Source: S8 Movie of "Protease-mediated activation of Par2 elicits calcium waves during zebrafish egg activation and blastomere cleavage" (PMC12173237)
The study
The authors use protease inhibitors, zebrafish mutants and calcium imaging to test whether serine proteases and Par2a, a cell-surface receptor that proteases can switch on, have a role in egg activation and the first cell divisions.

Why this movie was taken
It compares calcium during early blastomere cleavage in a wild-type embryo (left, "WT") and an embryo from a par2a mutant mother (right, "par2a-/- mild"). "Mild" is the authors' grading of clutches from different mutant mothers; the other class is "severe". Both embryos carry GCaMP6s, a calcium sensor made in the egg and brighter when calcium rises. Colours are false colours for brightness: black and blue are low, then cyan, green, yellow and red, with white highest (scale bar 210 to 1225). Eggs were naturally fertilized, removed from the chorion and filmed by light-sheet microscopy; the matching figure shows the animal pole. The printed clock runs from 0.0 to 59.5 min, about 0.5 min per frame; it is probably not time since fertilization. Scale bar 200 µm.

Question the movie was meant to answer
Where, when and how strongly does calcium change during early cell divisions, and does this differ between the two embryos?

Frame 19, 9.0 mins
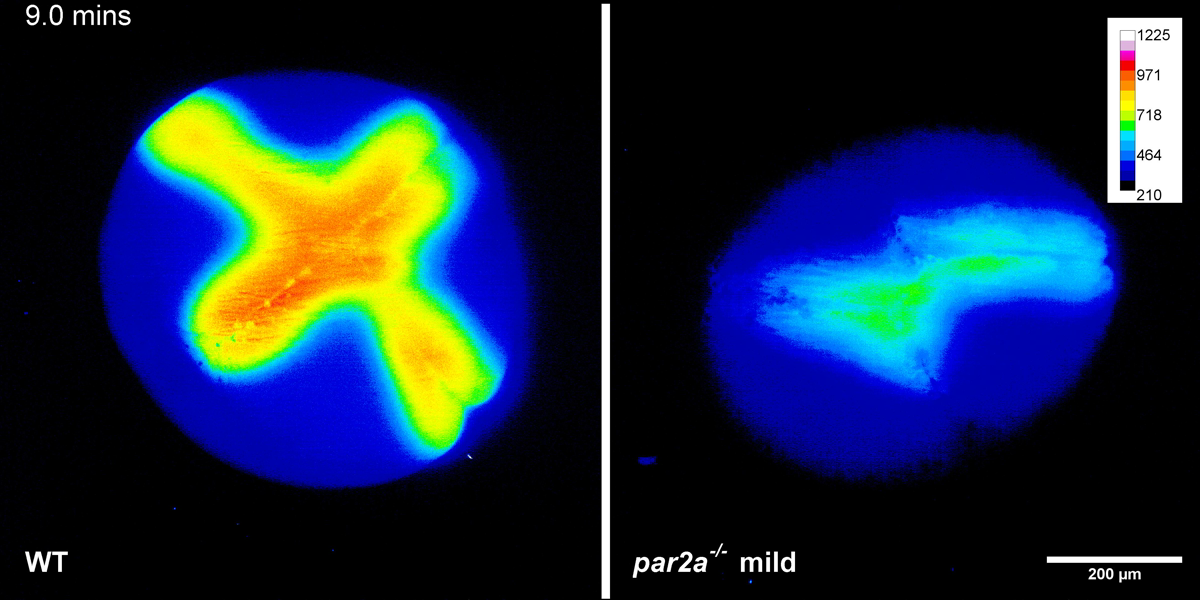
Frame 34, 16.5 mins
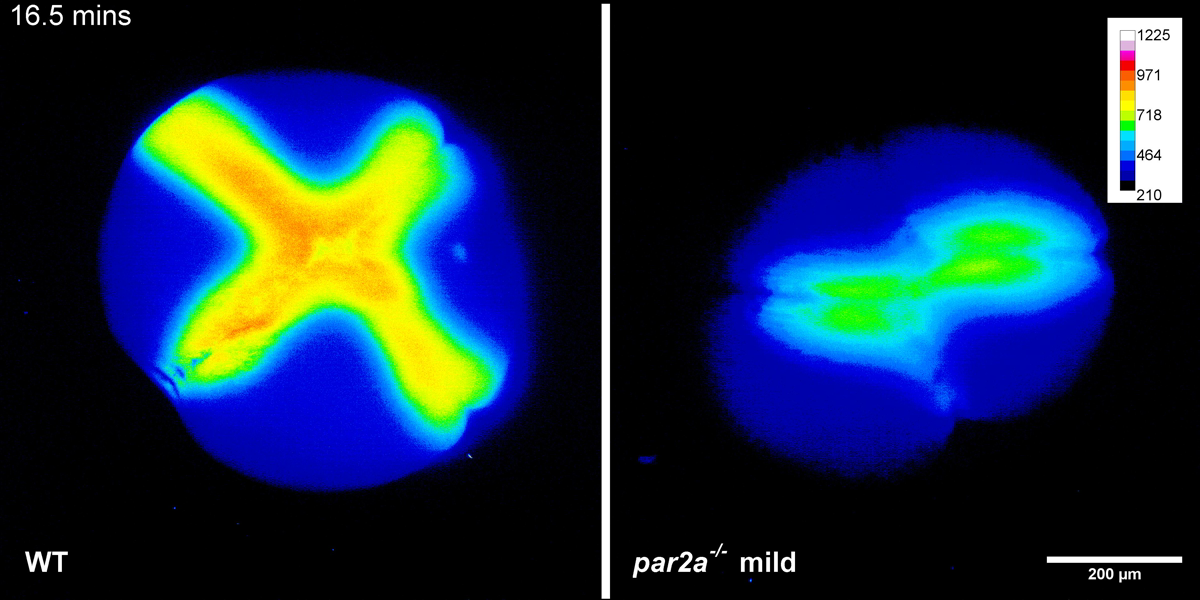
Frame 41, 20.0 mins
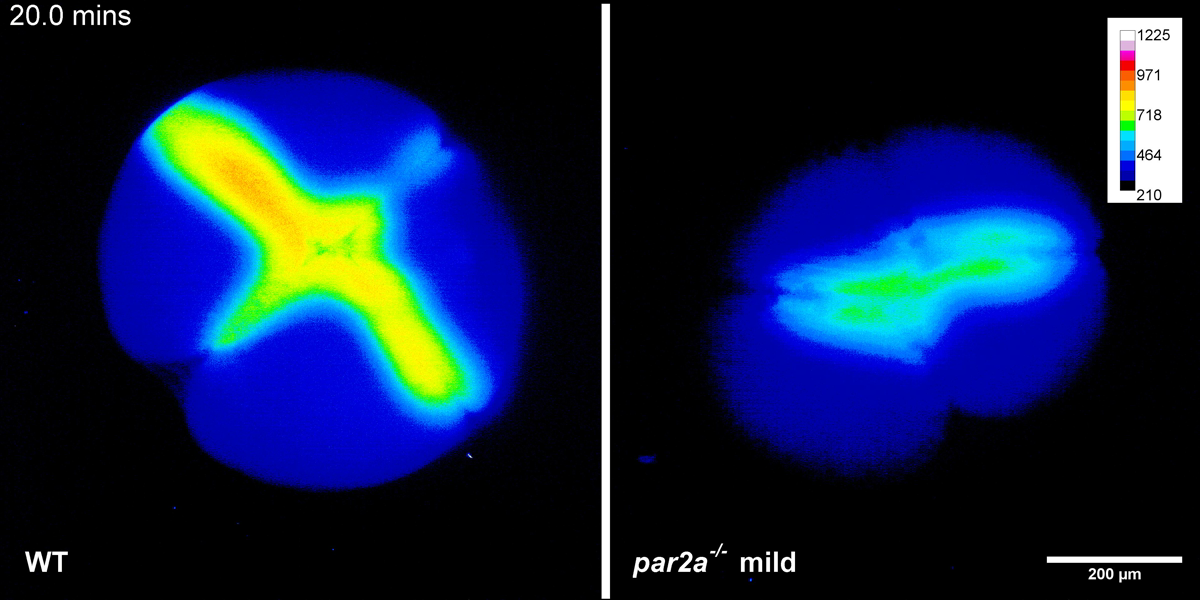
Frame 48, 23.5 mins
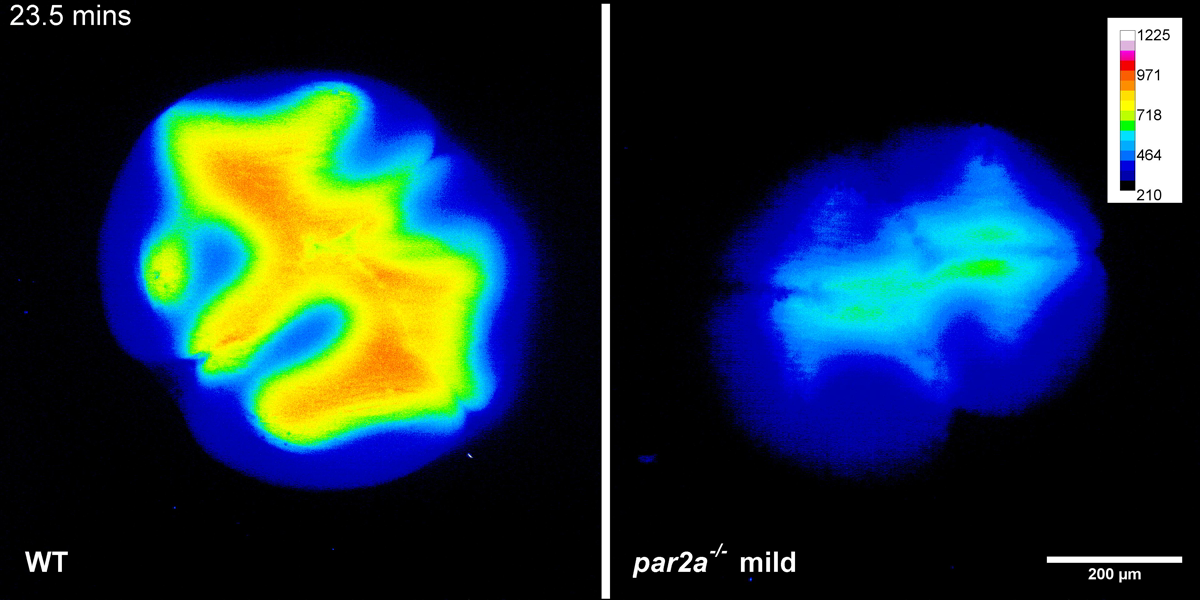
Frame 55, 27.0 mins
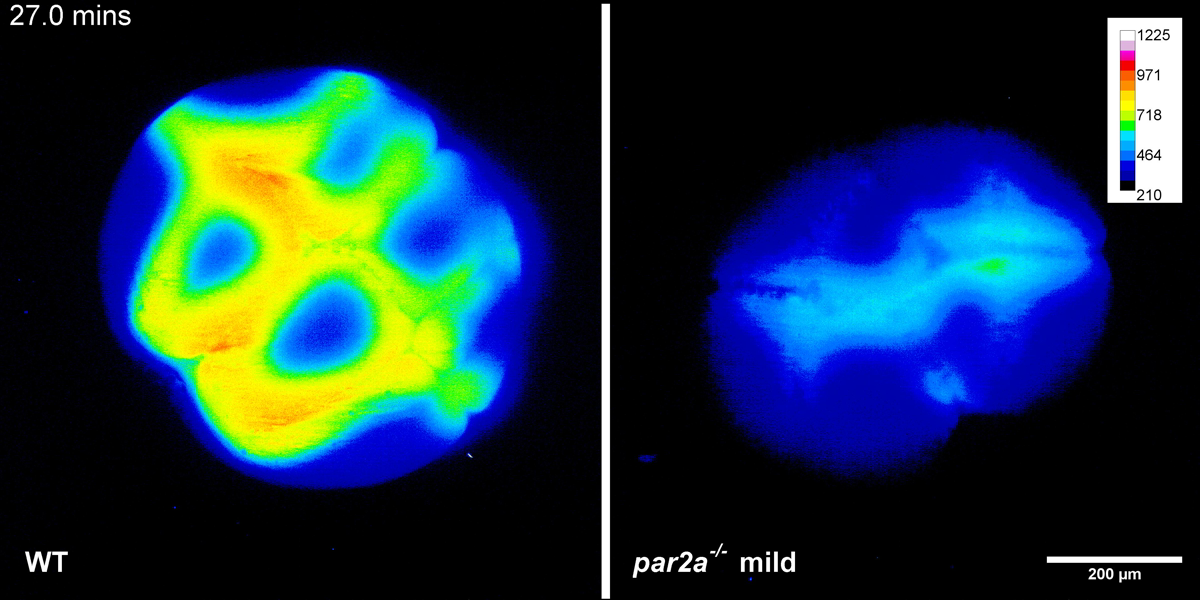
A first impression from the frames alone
A small calcium spot appears where a third-cleavage branch later forms, several minutes before it ignites. Frames show an isolated spot around 16.5-18.5 min (about 450-480) that fades by 20 min. By 22 min a strong third-cleavage branch occupies nearly the same part of that blastomere. Furrow-positioning calcium is known in zebrafish, but a weak forerunner that switches off first would suggest the site is marked before the main release. Inference: local stores or IP3 receptors there may be primed ahead of spindle signals. The spot also lies near the lobed flank of the first furrow, so it could be late first-furrow release.

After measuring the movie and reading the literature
Calcium spot flickers near a future furrow
In 1 of 4 cells of one wild-type zebrafish embryo, a small calcium spot flashed twice 2.5 to 4 minutes before that cell's next furrow signal lit up nearby, but a spot placed at random would often be as close, so a pre-marked furrow site is not shown.

The test this idea needs, many embryos scored against random positions, cannot be run: this is 1 spot in 1 of 4 cells of 1 wild-type embryo, and no other movie of the paper shows calcium during cleavage. The within-cell version came out weak.

During early cleavage a zebrafish embryo raises calcium along each new furrow. The claim is that a small spot marked the third furrow's site minutes beforehand.

The spot is real. It appears from nothing at frame 34, peaks at 35, dips, peaks again at 38 and is gone by 42. Steps of 0.9 to 1.5 levels dwarf the largest rise (0.06) at 200 quiet positions. It is therefore two pulses 1.5 min apart from a fixed point, clearly separated from the furrow arms at the second peak.

The link to the furrow is weak. That cell's third-furrow signal ignites at frame 43 as a separate patch. The spot lies just inside its edge, 42 µm from its centre, and inside the broad branch that follows, which favours the claim. But the branch's brightest line stays 18-30 µm to one side, and at frames 53-54 the spot site lies on the slope into a daughter cell's dim interior. Of all positions in that quiet flank, 22-33% are as near the patch centre and 43-48% as near the furrow line.

Other cells give no rule. The lower cell ignites first, without a forerunner. The left cell had a one-frame flash at its margin, 153 µm from its branch, and that site stayed dark. Later the end of a withdrawn second-furrow arm flickers. In the mutant, one third-cycle site was flat until it lit at frame 43; its signal is weak, so this says little. My event detector missed that patch and the wild-type frame-43 one, so its blanks are not proof.

The best reading is a sporadic, repeating local release in a quiet cell. Leftover first-furrow activity is possible, because the spot fades while that furrow's arm collapses. A nucleus or spindle signal would lie near the future plane by geometry alone. Cause and mechanism are untested.

The paper describes furrow initiation waves, but its figure shows this embryo only at 0, 15 and 30 min and whole-embryo averages; the spot is not reported. Localized transients are known in zebrafish blastomeres from the 32-cell stage (PMC3467228), and voltage signals precede furrows earlier (PMC9688842). What remains is a single early case of a known kind.

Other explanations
1. Site marked in advance for the third furrow (about 10%). Its main test, many embryos scored against random positions, cannot be run here. The within-cell version came out weak: 22-48% of positions do as well. FOR: same blastomere, inside the first patch's edge and the broad branch, 2.5-4 min lead. AGAINST: 1 of 4 cells only, branch peak 18-30 µm away, full darkening before ignition.
2. Late release from the first furrow or its lobes (about 14%). FOR: the spot fades as the upper-right first-furrow arm collapses (frames 38-41), and a frame-35 halo partly joins it to the bright centre. AGAINST: clear trough to the lobe; it starts from nothing while the lobe flank falls steadily.
3. Release near the nucleus or spindle (about 11%). FOR: a central nucleus lies near the coming division plane by geometry. AGAINST: not seen in the other three cells; no nuclear marker, so untested.
4. Local stress or wound from light, agarose or dechorionation, or a bright particle (about 5%). AGAINST: fixed, diffuse growing halo, graded decay. A wound is not excluded.
Noise, drift, display scaling and spliced frames are rejected as the cause.

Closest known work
PMC3467228 (opened in passages), nearest in kind: aperiodic localized Ca2+ transients in superficial zebrafish blastomeres from the 32-cell to 1K-cell stage. Same: brief local calcium transients in blastomeres. Differs: later stage, tied to axis formation, no furrow relation.
PMC9688842 (opened in passages): fluctuating membrane voltage at cleavage furrows before cytokinesis from the 1-cell stage, uneven among the four cells at the 4-8 transition. Differs: voltage, and no isolated spot that goes dark first.
PMC12173237 (source, opened in passages): same embryo, furrow initiation waves; the earlier flicker is not mentioned.
PMC5702060 (abstract only): IP3-evoked puffs recur at immobile sites in HEK cells; far smaller and faster.
Left as new: only that such a local, twice-pulsed transient can occur at the 4-cell stage, in 1 cell of 1 embryo. Older zebrafish furrow-calcium papers (Webb, Reinhard, Chang and colleagues; from memory, not opened) may already show it.

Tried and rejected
Noise, drift and colour-scale artefact as causes (rejected). A detector of isolated rises on both panels finds the obvious wild-type ignitions at frames 42 and 44, but it missed the wild-type frame-43 patch and a weak mutant patch at (840,208), frames 43-49, so its blanks are not proof of absence; I checked that mutant site by hand. My first chance estimate (13% and 26%) included the rim and was too favourable; replaced by a check. The frame-30 flash as a second forerunner: it lies 153 µm off and never relights by frame 60. Par2a-eGFP in S9: scattered puncta, no obvious patch ahead of the third furrow in 16 frames viewed, not a calcium test. Nine literature searches found no report of a 4-cell-stage forerunner; the key older papers were not among the results.

